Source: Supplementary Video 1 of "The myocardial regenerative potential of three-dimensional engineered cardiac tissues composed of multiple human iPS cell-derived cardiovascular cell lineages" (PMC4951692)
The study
The authors differentiate human induced pluripotent stem cells (line 201B6) into cardiomyocytes, endothelial cells and vascular mural cells, mix them in different combinations with collagen I and Matrigel to cast engineered cardiac tissues (ECTs), and test how cell composition affects the tissues in culture and after implantation onto infarcted rat hearts.

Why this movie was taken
It is part of the basic description of the ECTs in culture. Cells and gel are cast in a trough 20 mm long and 2 mm wide in a silicone-bottomed 6-well plate; both ends of the tissue are held by nylon mesh anchors. Three views are given in turn: macroscopic in culture, microscopic in culture, and macroscopic just after the anchors were cut off. No fluorescent marker, electrical pacing or drug is mentioned for this movie. The text cites it with the cardiomyocyte plus endothelial cell tissue, but the caption does not state the composition. Tissue age, playback speed and scale are not given.

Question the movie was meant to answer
Does the tissue show any movement of its own in culture, and if so, of what kind, where, and how does it look when the ends are held or released?

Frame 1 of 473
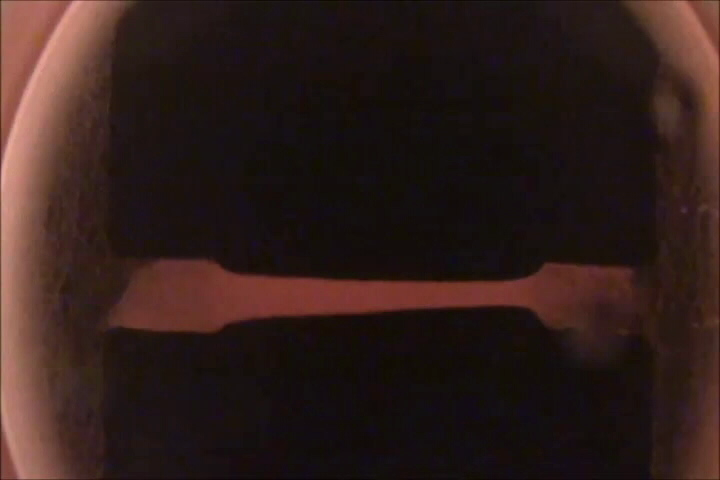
The tissue is a strip of human iPS-cell-derived heart cells in collagen I and Matrigel, anchored at both ends and already compacted into a slender cord. In engineered tissues like this, cells grip the collagen through integrins and pull with actomyosin, squeezing out fluid and drawing fibres together. Because the anchors block shortening, the strip thins sideways and tension builds along its length, which tends to align cells and matrix. The shape here fits that history: the ends stay broad where they are anchored, while the free span has narrowed to roughly half their width or less, and is thinnest toward one end, perhaps from uneven cell or gel density.

The cardiomyocytes supply the active beat. In such cells, spontaneous depolarisation opens calcium channels, calcium released from internal stores switches on the sarcomeres, and gap junctions can pass excitation from cell to cell. Endothelial or mural cells, if present, would mainly support the cardiomyocytes and remodel the matrix; the composition is not stated.

The movie asks whether this tissue moves by itself, unpaced, and how restraint shapes that movement. One frame shows slow compaction and a continuous, intact strip under probable resting tension; it cannot yet show whether the strip is beating, or at which phase it was caught.

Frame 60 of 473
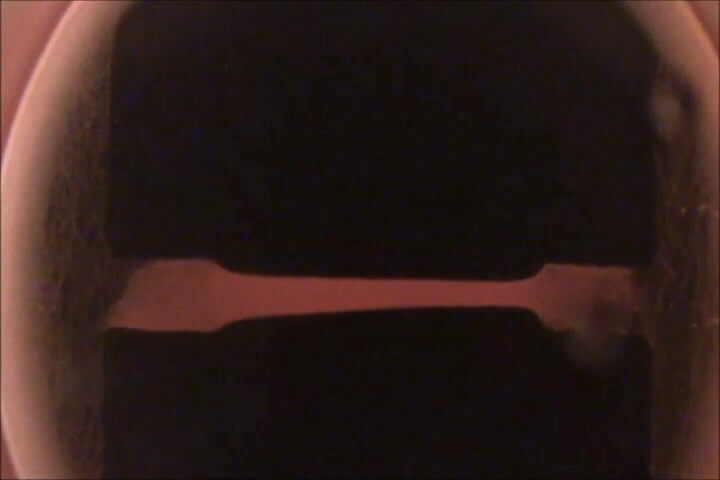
The anchored tissue is already beating, faintly: the free span bows a little to one side and back again and again while both broad ends, the mesh and the well stay still. After a brief still picture at the start, one cycle takes about 21 frames. The swing is largest in the thinner half of the span, where it reaches about 7% of the cord's width, and fades toward both anchors. Because the well does not share it, camera shake or video noise is a poor explanation; pacing is not mentioned, so the rhythm is probably the cardiomyocytes' own.

With both ends held, sarcomere shortening should turn mostly into tension. A cord that is slightly curved or unevenly tapered can still straighten or bow as that tension rises and falls, which probably makes this small sideways motion. The thinner half swings first and the wider half follows about five frames later, which would fit contraction spreading along the cord or a bend passing passively through it.

The span keeps its length and taper between cycles, so the collagen and its cell attachments carry the load without visible creep. Compaction, which in similar tissues takes hours to days, would not show here.

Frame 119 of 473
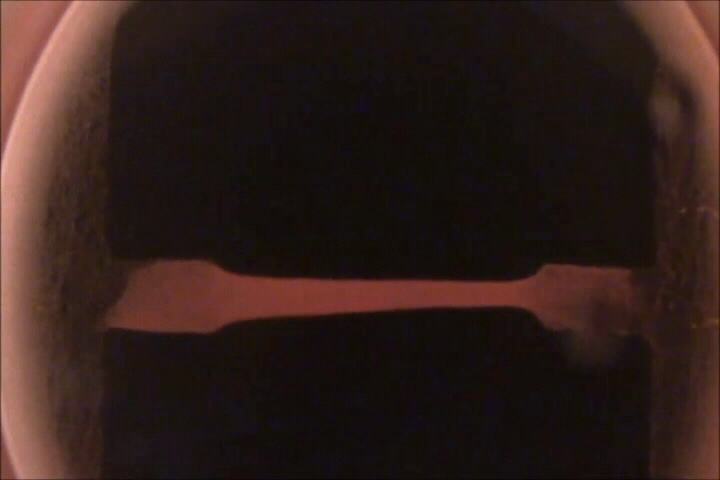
The anchored tissue keeps beating at a steady pace. The span bows to one side about every 21 frames, near frames 79 and 101 and beginning again at the end of this stretch, and returns each time, with the thinner half again moving first and most. Such regularity fits cardiomyocytes driven by one stable pacemaking source and coupled well enough to follow it, although coupling is not itself shown; in other human engineered heart tissues, spontaneous beating is likewise regular (PMC3197640).

The broad ends and mesh barely move and the cord returns close to its earlier course. The matrix and its attachments therefore take repeated loading without visible slippage, and no region shortens lastingly at another's expense. Most of the contraction is probably nearly isometric, felt as tension at the anchors, with only the unbalanced part appearing as sideways bowing. Which side of the swing is peak contraction cannot be told, because the motion is close to an even to-and-fro without a clear pause.

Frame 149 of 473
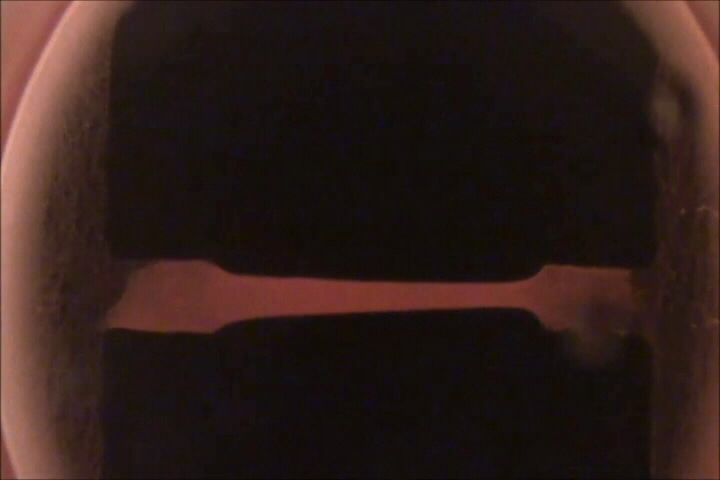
The anchored tissue completes one more small sideways beat, near frame 122, then stops swinging. The next excursion would be due around frame 143 at the earlier pace, but the span stays near its other position, apart from slight creep, until the view ends. This may be a genuine pause in cardiomyocyte firing; discontinuous firing is known in similar human tissue (PMC3197640). One missed cycle is too little to call the rhythm irregular.

If the pause is rest, the position now held would be the relaxed course of the cord and the opposite bow the twitch, a tentative assignment. The broad ends keep their outline and their grip on the mesh throughout, so the force produced in the earlier beats has not peeled the tissue from its anchors. The span still keeps its length and taper, as expected of a cord whose contraction is largely held as tension.

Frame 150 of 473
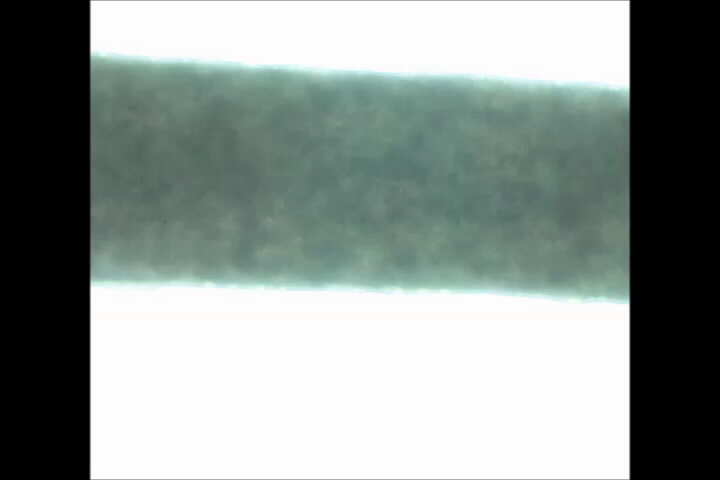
The tissue is now seen through the microscope, still in culture, so the difference from the last view is a change of scene and not a response. This segment of the cord is a continuous, densely packed body with no visible gaps or tears. Its two nearly straight, roughly parallel borders fit the resting tension inferred earlier: in anchored gels, cells pulling on collagen draw the free surface smooth and taut.

Transmitted light is strongly blocked across the whole width, and the mottling inside probably comes from cells and matrix overlapping through the depth. Individual cardiomyocytes, sarcomere striations and any endothelial or mural cells cannot be told apart, so neither alignment nor composition can be read here.

One frame cannot show a beat. If the cardiomyocytes are contracting, the borders and internal mottling should shift and return together. Motion in step across this segment would suggest electrically coupled cells, although passive pulling by neighbouring regions could also move it.

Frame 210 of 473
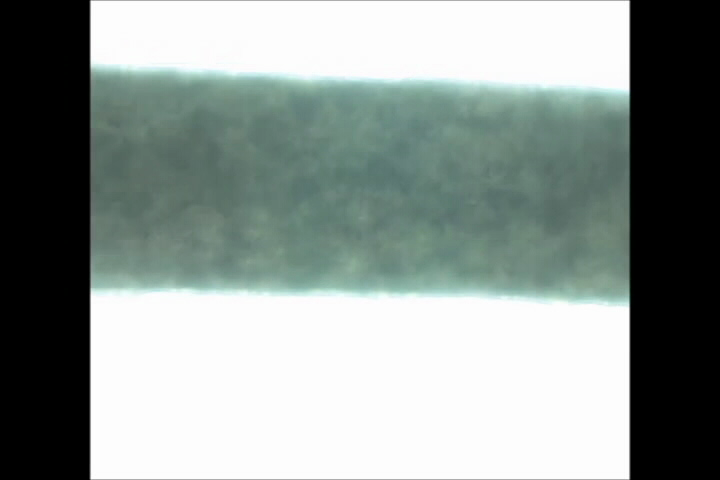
The tissue is beating: this anchored segment lies almost still, is pulled one way along the cord, swings past its resting place to the opposite side, then eases back to rest, with no pacing mentioned. The first extreme comes near frame 173 and the second near frame 184; rest follows from about 194 to 206, and by the current frame the next beat has begun with the same first pull. Each swing carries the segment lengthwise by about a tenth of the cord's width, with a smaller sideways shift.

Cardiomyocytes are probably driving it through spontaneous calcium-triggered sarcomere shortening, and the still phase is plausibly diastole. During the first pull the segment lengthens and narrows by only about 1%, which fits being stretched by stronger contraction elsewhere. The second swing is as large as the first and is briefly held, so it looks more like an active pull from the other direction than elastic overshoot.

The side toward which the segment is first pulled moves earlier and swings sideways about twice as far, so contraction may reach that side first. Moving almost in step is consistent with electrical coupling, though towing could look similar.

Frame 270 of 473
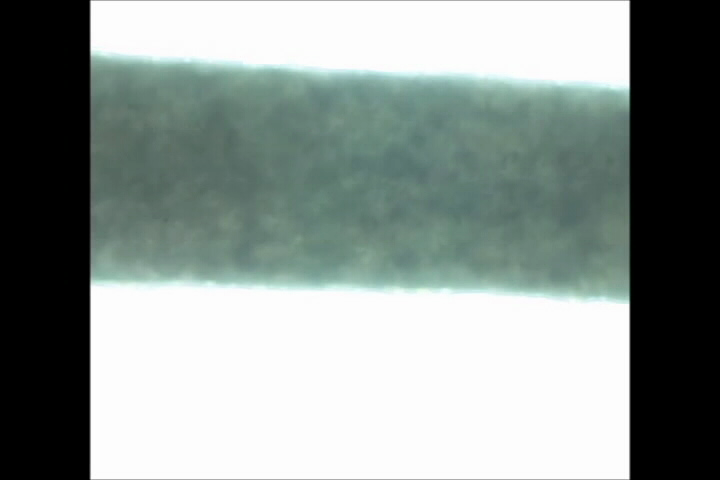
The tissue keeps a regular rhythm, and each beat repeats the same two-way pull. The segment reaches its first extreme near frame 213, jumps to the opposite extreme by about 224, recoils ever more slowly and then rests until about 247; the next beat follows with extremes near 254 and 264, and the current frame catches it almost back at rest. Successive beats are about 40 frames apart and nearly identical, as expected if one stable source, probably spontaneously depolarising cardiomyocytes, triggers them.

The fast reversal could be contraction moving from one part of the held cord to another: first one side wins, then the other. The slowing return fits calcium removal, cross-bridge detachment and viscoelastic recoil of stretched collagen and cells. Positions pass smoothly through each beat, so this order is unlikely to come from sampling too sparsely.

Width falls by only about 1% at the first extreme and is back near its resting value at the second, so most of this segment's motion is transmitted along the cord, although its own cells may also contract. The matrix returns to the same place each time, so repeated loading is not visibly loosening it.

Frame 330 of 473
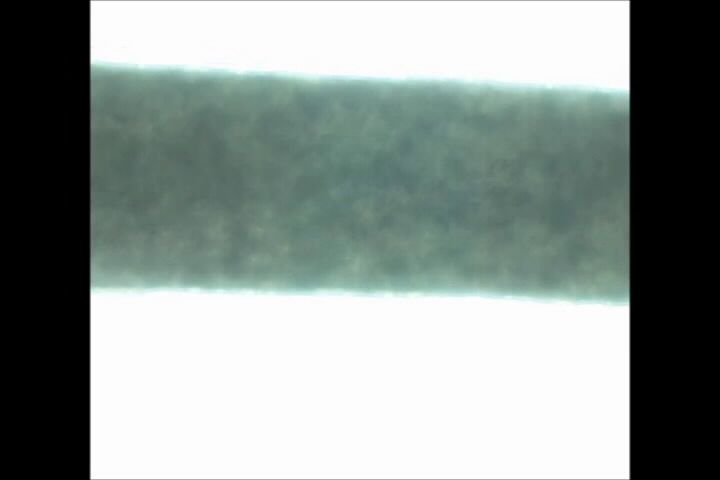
The tissue rests, beats once more and begins another beat. After easing back by about frame 273 the segment stays almost still until about 287, is pulled to its first extreme near 295, reverses to the other extreme near 305, and is at rest again from about 313 to 327. The current frame catches the next pull about a third of the way out. The rest lies between the two extremes, where stress from both sides balances, and is longer than either swing, which supports reading it as diastole.

Interior landmarks across the segment travel along the cord by similar distances. The small difference between them, a stretch of roughly 1% during the first pull, says that this stretch is mainly towed while cells elsewhere shorten; its own cardiomyocytes may still develop force that their neighbours balance.

The sideways swing of the first pull is about twice as large, and starts a little earlier, on the side toward which the segment is drawn. That order fits contraction beginning beyond that side and spreading along the cord, though neither voltage nor calcium is seen. The second swing shifts both sides by more similar amounts.

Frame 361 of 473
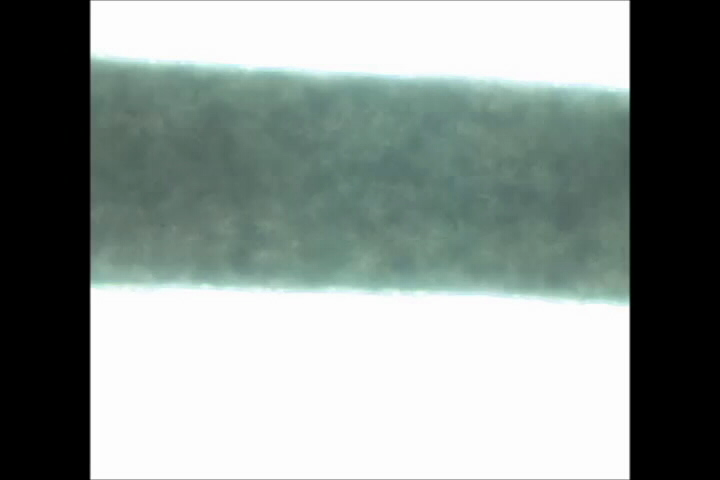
The tissue completes another spontaneous beat of the same form. The segment is drawn on to its first extreme near frame 334, jumps back past its resting place to the opposite extreme near 346, then returns ever more slowly until it is almost still. That fading return fits falling cytosolic calcium and cross-bridge detachment, with stretched collagen and cells recoiling against viscous drag. The near-still position is the same one reached between earlier beats, so it is a plausible diastolic position.

The cord is therefore pulled first one way, then the other within a beat, probably because regions nearer the two anchors contract slightly out of step. An equally large second swing, held for a few frames, is harder to explain by passive overshoot in a soft, strongly damped tissue. Width narrows by about 1% at the first extreme and recovers by the second, so the segment still looks largely towed. The tilt arises mainly in the first pull, when one side swings about twice as far sideways; during the reversal both sides shift by more similar amounts.

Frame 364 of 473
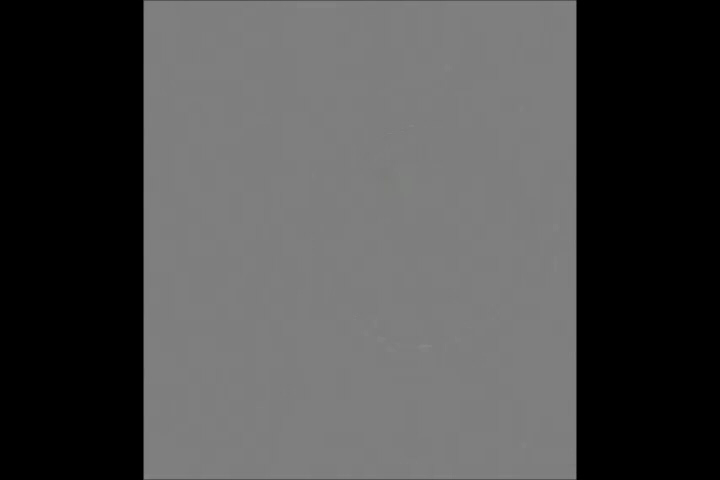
The last moments of the microscopic view show the cord almost at rest: its borders and internal mottling barely move. This extends the near-pause described earlier and fits cardiomyocytes with low cytosolic calcium between beats; the same position was held between every earlier beat.

The recording then changes scene, and the current frame is an almost blank picture from incomplete video decoding, so it says nothing about tissue shape, contraction or survival. Its few faint marks cannot be read as anatomy. The beat has not stopped and the cord has not dissolved, as far as this frame can tell.

The next view is probably the tissue just after its anchors were cut. Without those fixed ends, stored tension should let the cord recoil, and sarcomere shortening should appear more as movement than as force. A much larger whole-tissue movement there would support the idea that restraint was keeping the beat small in the first macroscopic view.

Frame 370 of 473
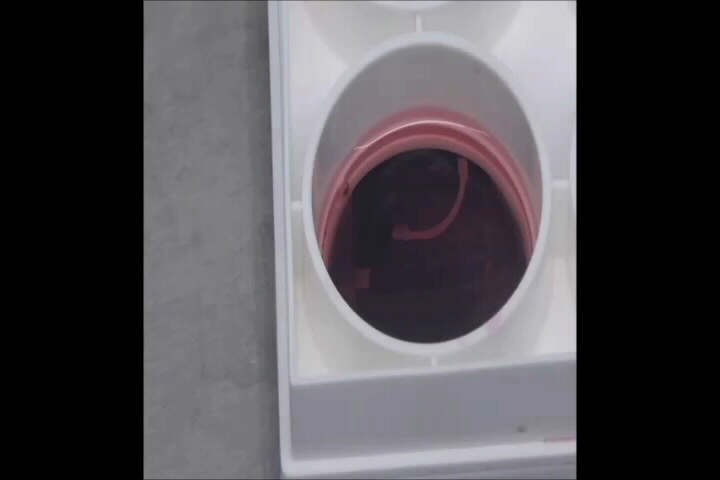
The tissue is now free of its anchors and lies as a slack, curved cord in the medium, no longer pulled straight. With the mesh cut away, nothing opposes the resting tension carried by collagen and cells, so the strip can recoil and bend. The curve could reflect one face being more compacted or more contractile than the other, but cutting and drifting in fluid could also have set it. How far it shortened cannot be judged, because the view and scale changed and the release itself is not shown.

The cord survives release as one continuous piece, and its ends are still broader than the span, a shape left over from remodelling at the anchors. That suggests the remodelled matrix holds its form without external support.

No beat can be read yet: the curve and both ends keep their positions over the few frames in which the picture resolves. If the cardiomyocytes still fire, their shortening should now bend or draw in the free ends.

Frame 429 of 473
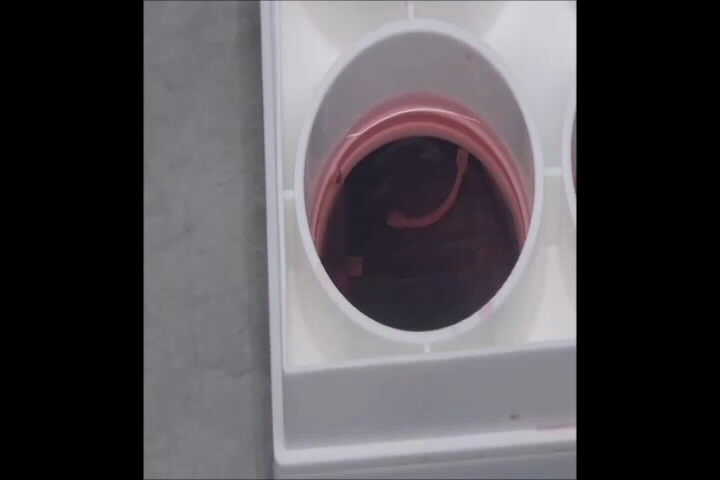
The released tissue is beating without any described pacing: twice the slack cord partly straightens, near frames 384 and 420, then settles back into nearly the same curve. Each time the depth of the bend falls by about half and the ends move roughly 5% farther apart, with the lower end visibly swinging farthest, while the well and the loose piece in it hold their places relative to one another. That argues against camera motion or sloshing medium. The curve lasts longer than the straightened state, so it is probably rest, and straightening the twitch.

This differs from the expectation that contraction would draw the ends together. If straightening is the twitch, cardiomyocytes near the convex face may shorten more strongly, or the concave face may be more compacted and stiffer. Elastic recoil of collagen and cells could then restore the bend. True shortening along the cord cannot be measured, because the upper end slips partly under the reflection at the fluid's edge.

The bending is many times larger, relative to the cord's width, than the slight bowing of the held tissue, which supports the idea that the anchors turned most of the contraction into tension. Motion of the whole cord fits electrically coupled cells, though conduction itself is not shown.

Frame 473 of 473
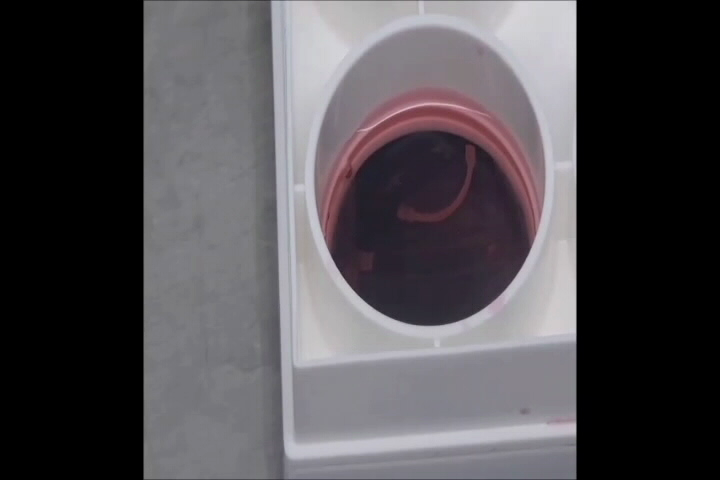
The released tissue beats once more without described pacing: from its resting curve the cord snaps nearly straight by about frame 451, then bends back just as briefly and stays curved to the end. This twitch is briefer than the two before it and goes further, with the bend reduced by more than half and the ends about a tenth farther apart. The lower end again swings farthest while the loose piece and the well stay put, so the movement comes from the tissue. The interval since the last beat, a little over 30 frames, is close to the one before. A third return to the same curve strengthens the view that the curve is diastole and straightening is systole.

The twitch is mainly unbending, probably because cardiomyocytes near the convex face pull harder or that face is less stiff; shortening of a few percent along the cord would escape notice. Stored elastic strain in collagen and cells would then restore the bend, and a roll or lift out of view could contribute.

Taken together, the movie shows intrinsic beating: a slight sideways bowing of the whole held cord, a two-way shift of the held cord under the microscope, and large whole-cord movement once the ends are free. It cannot show pacemaker site, voltage, or cell composition.

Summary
Engineered heart tissue couples two forces: a slow resting pull of cells on collagen, and brief twitches of cardiomyocytes, known from other work to follow calcium release onto sarcomeres. Playback speed is not given, so times are frame numbers. In frames 1-149 the anchored cord stays taut, its thinned span and broad ends fitting earlier compaction against fixed ends. It already beats: after a still start, the span bows slightly sideways about every 21 frames, most in its thinner half, until about frame 128; then it stays still to the end of this view, missing the next expected beat. From frame 150 the microscope shows five beats of the still-held cord, about 40 frames apart. In each, the segment rests, is pulled one way along the cord, swings past rest to the other side, and eases back. It stretches and narrows by only about 1% in the first pull, so it is probably largely towed by contraction elsewhere. Frames 364-367 are a decoding failure at the scene change. By frame 370 the cut tissue lies slack and curved. Near frames 384, 420 and 451 it straightens briefly and bends back, probably because cardiomyocytes pull unequally across its thickness and elastic matrix restores the curve.

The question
Yes: the tissue beats on its own, as repeated, reversible movement with no pacing described, and does so in all three views. Held tissue bows sideways by only about 7% of its width in the whole-tissue view, while the well stays still, and shifts to and fro by about a tenth of its width each way under the microscope. Released tissue moves as a whole, losing half or more of its bend with each twitch, with the lower end swinging farthest. This fits anchors turning most shortening into tension, but force is not measured and the cutting is not shown. Cycle length differs between views (about 21, 40, and 32-35 frames), which could reflect different conditions, tissues or playback. True beat rate, origin and conduction remain unknown.

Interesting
1. The released cord straightens during its brief phase instead of drawing its ends together. This could mean contractile cells or stiff matrix are unevenly distributed between its two faces. I am confident of the straightening, moderately of its being systole, and unsure of the cause. Calcium imaging during the beat, with cross-sections stained for troponin and collagen, would test it.

2. The held cord does not move all at once. Under the microscope the segment travels one way, then the other, and the side first pulled toward starts slightly earlier; in the whole-tissue view the thinner half swings about five frames before the wider half. Contraction may spread from one end, or bending may pass through passively. The order is fairly clear; the cause is not. Optical mapping with strain mapping along the whole cord would separate them.

3. The anchored span is unevenly tapered, and its thinner half bows most. The neck may reflect sparser cells or gel, and might bear higher stress. The taper and larger swing are clear; their cause is a guess. Local cell counts, stiffness measurements and time-lapse imaging from casting would help.

